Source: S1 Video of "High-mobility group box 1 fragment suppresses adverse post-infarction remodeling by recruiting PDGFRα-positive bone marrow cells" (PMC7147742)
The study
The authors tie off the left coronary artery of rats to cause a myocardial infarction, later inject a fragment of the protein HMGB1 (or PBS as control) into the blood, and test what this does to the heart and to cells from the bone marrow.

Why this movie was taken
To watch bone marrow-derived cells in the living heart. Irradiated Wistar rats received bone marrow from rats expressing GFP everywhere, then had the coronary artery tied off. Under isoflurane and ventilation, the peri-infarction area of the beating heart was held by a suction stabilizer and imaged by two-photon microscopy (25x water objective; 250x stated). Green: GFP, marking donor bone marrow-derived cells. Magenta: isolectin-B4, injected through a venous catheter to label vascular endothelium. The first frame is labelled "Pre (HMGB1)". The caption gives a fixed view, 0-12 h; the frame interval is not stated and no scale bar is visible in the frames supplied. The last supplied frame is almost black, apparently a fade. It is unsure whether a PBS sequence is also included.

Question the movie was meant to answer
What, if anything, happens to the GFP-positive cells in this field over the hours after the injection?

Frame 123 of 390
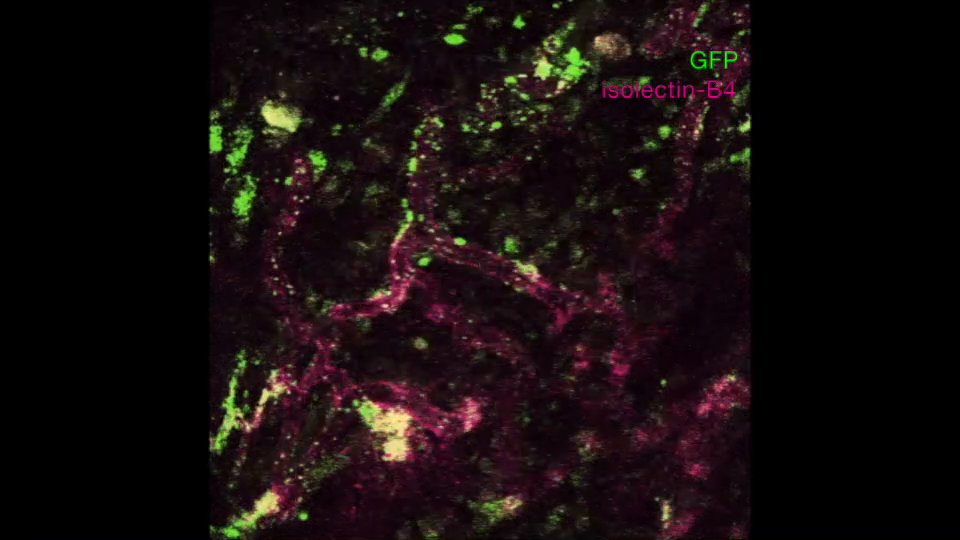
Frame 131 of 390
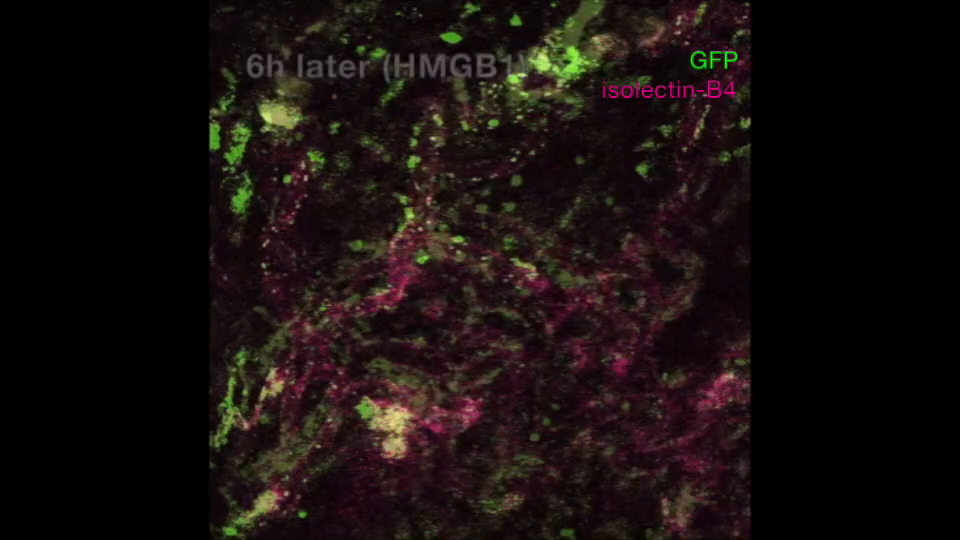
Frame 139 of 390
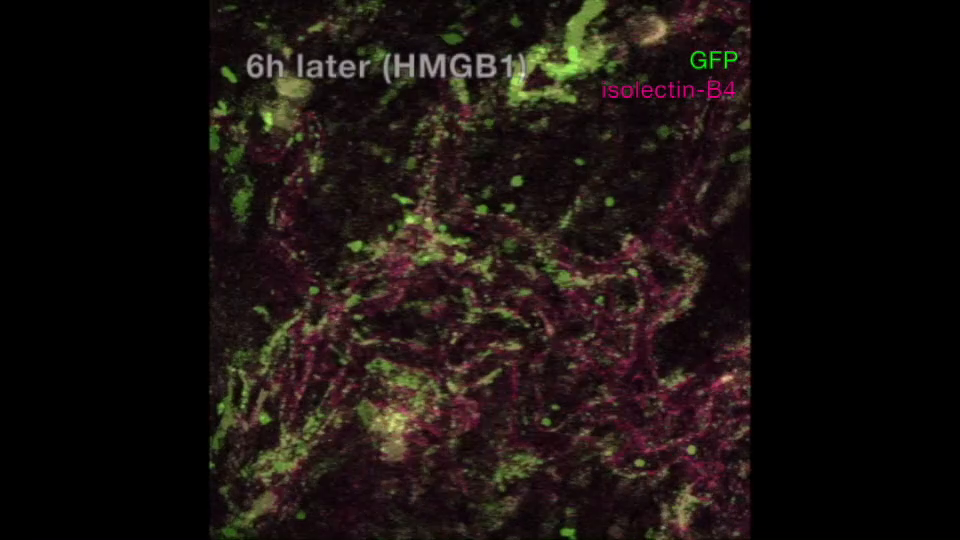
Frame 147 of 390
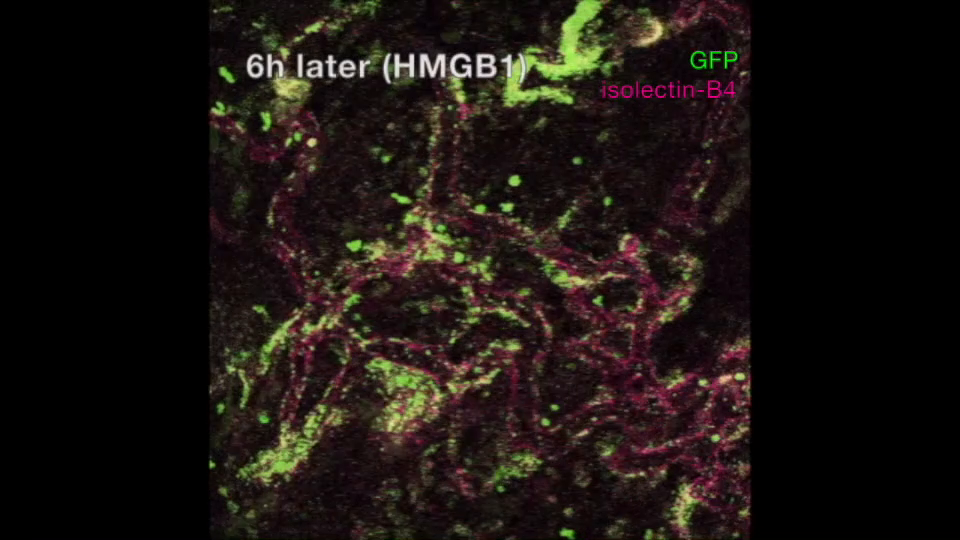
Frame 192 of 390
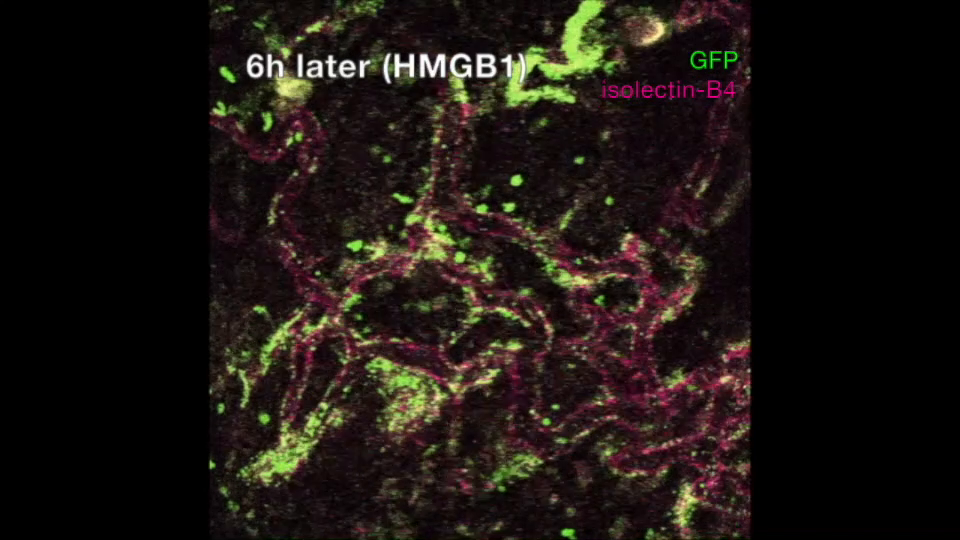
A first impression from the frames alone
At 6 h fine GFP-bearing grains line capillary walls that were mostly clean at baseline. Seen: at baseline, small dual-signal specks lie mostly inside vessel lumens and walls are largely lectin-only. At 6 h many capillaries are edged by rows of grains much smaller than the compact donor cells, often with lectin, and these stay fixed. Inference: besides whole leukocytes, the endothelium may hold donor-derived fragments such as platelets, vesicles or neutrophil remnants, or thin processes of perivascular macrophages. Platelets from GFP marrow could be labelled, and activated endothelium is known to bind platelets. A new dose of lectin, bleed-through, autofluorescence or a different depth could also give grains, and the notes do not separate these.

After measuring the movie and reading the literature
Green signal edges small heart vessels at 6 h
Six hours after injection the walls of all nine small heart vessels that could be compared carry more green signal than before, beyond what shake alone explains, but a changed focal plane and a missing control leave it open whether donor marrow cells really built up there.

Two decisive tests cannot be run: there is no z-stack at baseline and no PBS or GFP-negative heart. The PBS movie was withdrawn after a reviewer noted unequal green cells at the start. Everything here is one field.

Seen: at six hours many small vessels beside the infarct are edged with green. Median green on lectin-marked walls goes from 3.5 to 25.4, and grains favour walls over chance, 36% against 10%. Baseline walls carry grains too, so "clean" is too strong, and "fixed" is shown only for a clip of about 35 distinct frames.

I first suspected imaging conditions alone. Baseline sways with an SD of 2.9 px against 0.29 px at six hours, and green background is 2.25 times higher at six hours. The strongest correction brings grain number to 1.08-fold (0.93-1.29). But a fairer test went against that reading. With baseline jitter imposed on the six-hour frames, grains stay 2.3-fold higher, or 1.7-fold after gain correction. With compact cells masked, wall green rises in 9 of 9 paired vessels, and in 7 of 9 by median (5 of 9 by mean) more than the background does. Without masking, integrated green over lectin rose in only 7 of 9. So grain number is inflated by motion and gain, while the overall wall green is not fully explained by them.

The remaining confound is depth. The best match between baseline and six hours needs a shift of about 40 pixels and reaches r=0.44; twelve hours does not match. New vessels and sharp paired walls appear at six hours. Baseline walls a few micrometres away could already have been green.

The material is unidentified. Bleed-through is unlikely, because green and lectin hardly correlate on walls. Green lies slightly outside the lectin line in 11 of 12 vessels, mean 1.2 px, which leans towards cells around the vessel rather than debris inside. That offset is smaller than a grain and nearly half of positions are level. Grain width matches baseline, so no fragment class is shown. Autofluorescence is untested.

The source paper reports GFP cell accumulation and GFP cells within vessel walls in fixed tissue, but no grains. I put a changed plane and display revealing perivascular donor signal at 45%, real build-up of such cells at 38%, and endothelial-bound fragments at 7%. At most this is a live view of a known kind of event, and says nothing about HMGB1.

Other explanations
1. Real accumulation of donor cells or their processes around vessels, 0-6 h (about 38%). For: the paired-vessel test; compact objects 19, 45, 50; paper reports accumulation. Against: one field, shifted plane, no PBS; 12 h is not the same field (lectin r=0.10).
2. Platelets, vesicles or leukocyte remnants on endothelium (about 7%). For: platelets and neutrophils adhere in injured mouse coronary capillaries. Against: the slight outward offset. This is weak: it is far below the 6 px grain width, nearly half of positions are level, and nearby cells can bias it. Grain width does not differ from baseline.
3. Autofluorescence as the main source (about 7%): yellow and brown dual-signal patches exist at baseline; no GFP-negative heart, so untested.
4. Lectin bleed-through or re-dosing (about 3%). Against: green and lectin hardly correlate in walls (r=0.13) and 27% of lectin-bright wall pixels have green below 10. A re-dose is not described.
5. Compression or pixel lattice: no peak at grain scale, spectral excess only near the pixel limit.

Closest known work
PMC7147742 (source, opened) is nearest: GFP cells accumulate and some sit in vessel walls in histology. Left as new: only the in vivo appearance of rows of fine green along vessels in this one field.
PMC6207786 (passages opened): two-photon rat heart imaging with isolectin-B4 at 15 frames/s; in GFP marrow chimeras white cells invade after ischaemia-reperfusion, and z movement is not measured. Differs: acute injury, no wall grains in the passages read.
PMC6803816 (passages opened): neutrophil adhesion and platelet microthrombi in mouse coronary capillaries, CD41-labelled; hours after reperfusion, not two weeks after infarction.
PMC11319501 (passages opened): GFP marrow-derived cells sorted from rat heart include macrophages, neutrophils, endothelial and smooth muscle/fibroblast clusters; no live imaging.
PMC6281303 and PMC4457135 (search listing only): HMGB1 recruiting marrow mesenchymal cells in hamster heart and mouse skin.

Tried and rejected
Motion and uniform gain as the whole cause: my first reading leaned on this, but imposed jitter leaves 2.3-fold, jitter plus gain 1.7-fold, and 7 of 9 vessels rise by median more than the background gain; only the strongest blur-plus-gain match abolishes the grain excess. Bleed-through as whole cause: rejected. Pixel lattice: not found. Looped clips: repeating residuals at about 9 frames (baseline) and 4 (12 h) look like rhythmic motion; frames at the tested baseline lags are not identical. 12 h as a same-field repeat: rejected. Baseline outward offset: 11 positions, one-sided in each vessel, all outward at +3 px; not usable for a before/after claim. The paired-vessel bands were placed by hand, and the lower vessel differs strongly in lectin and area between times, so that pair is weak.

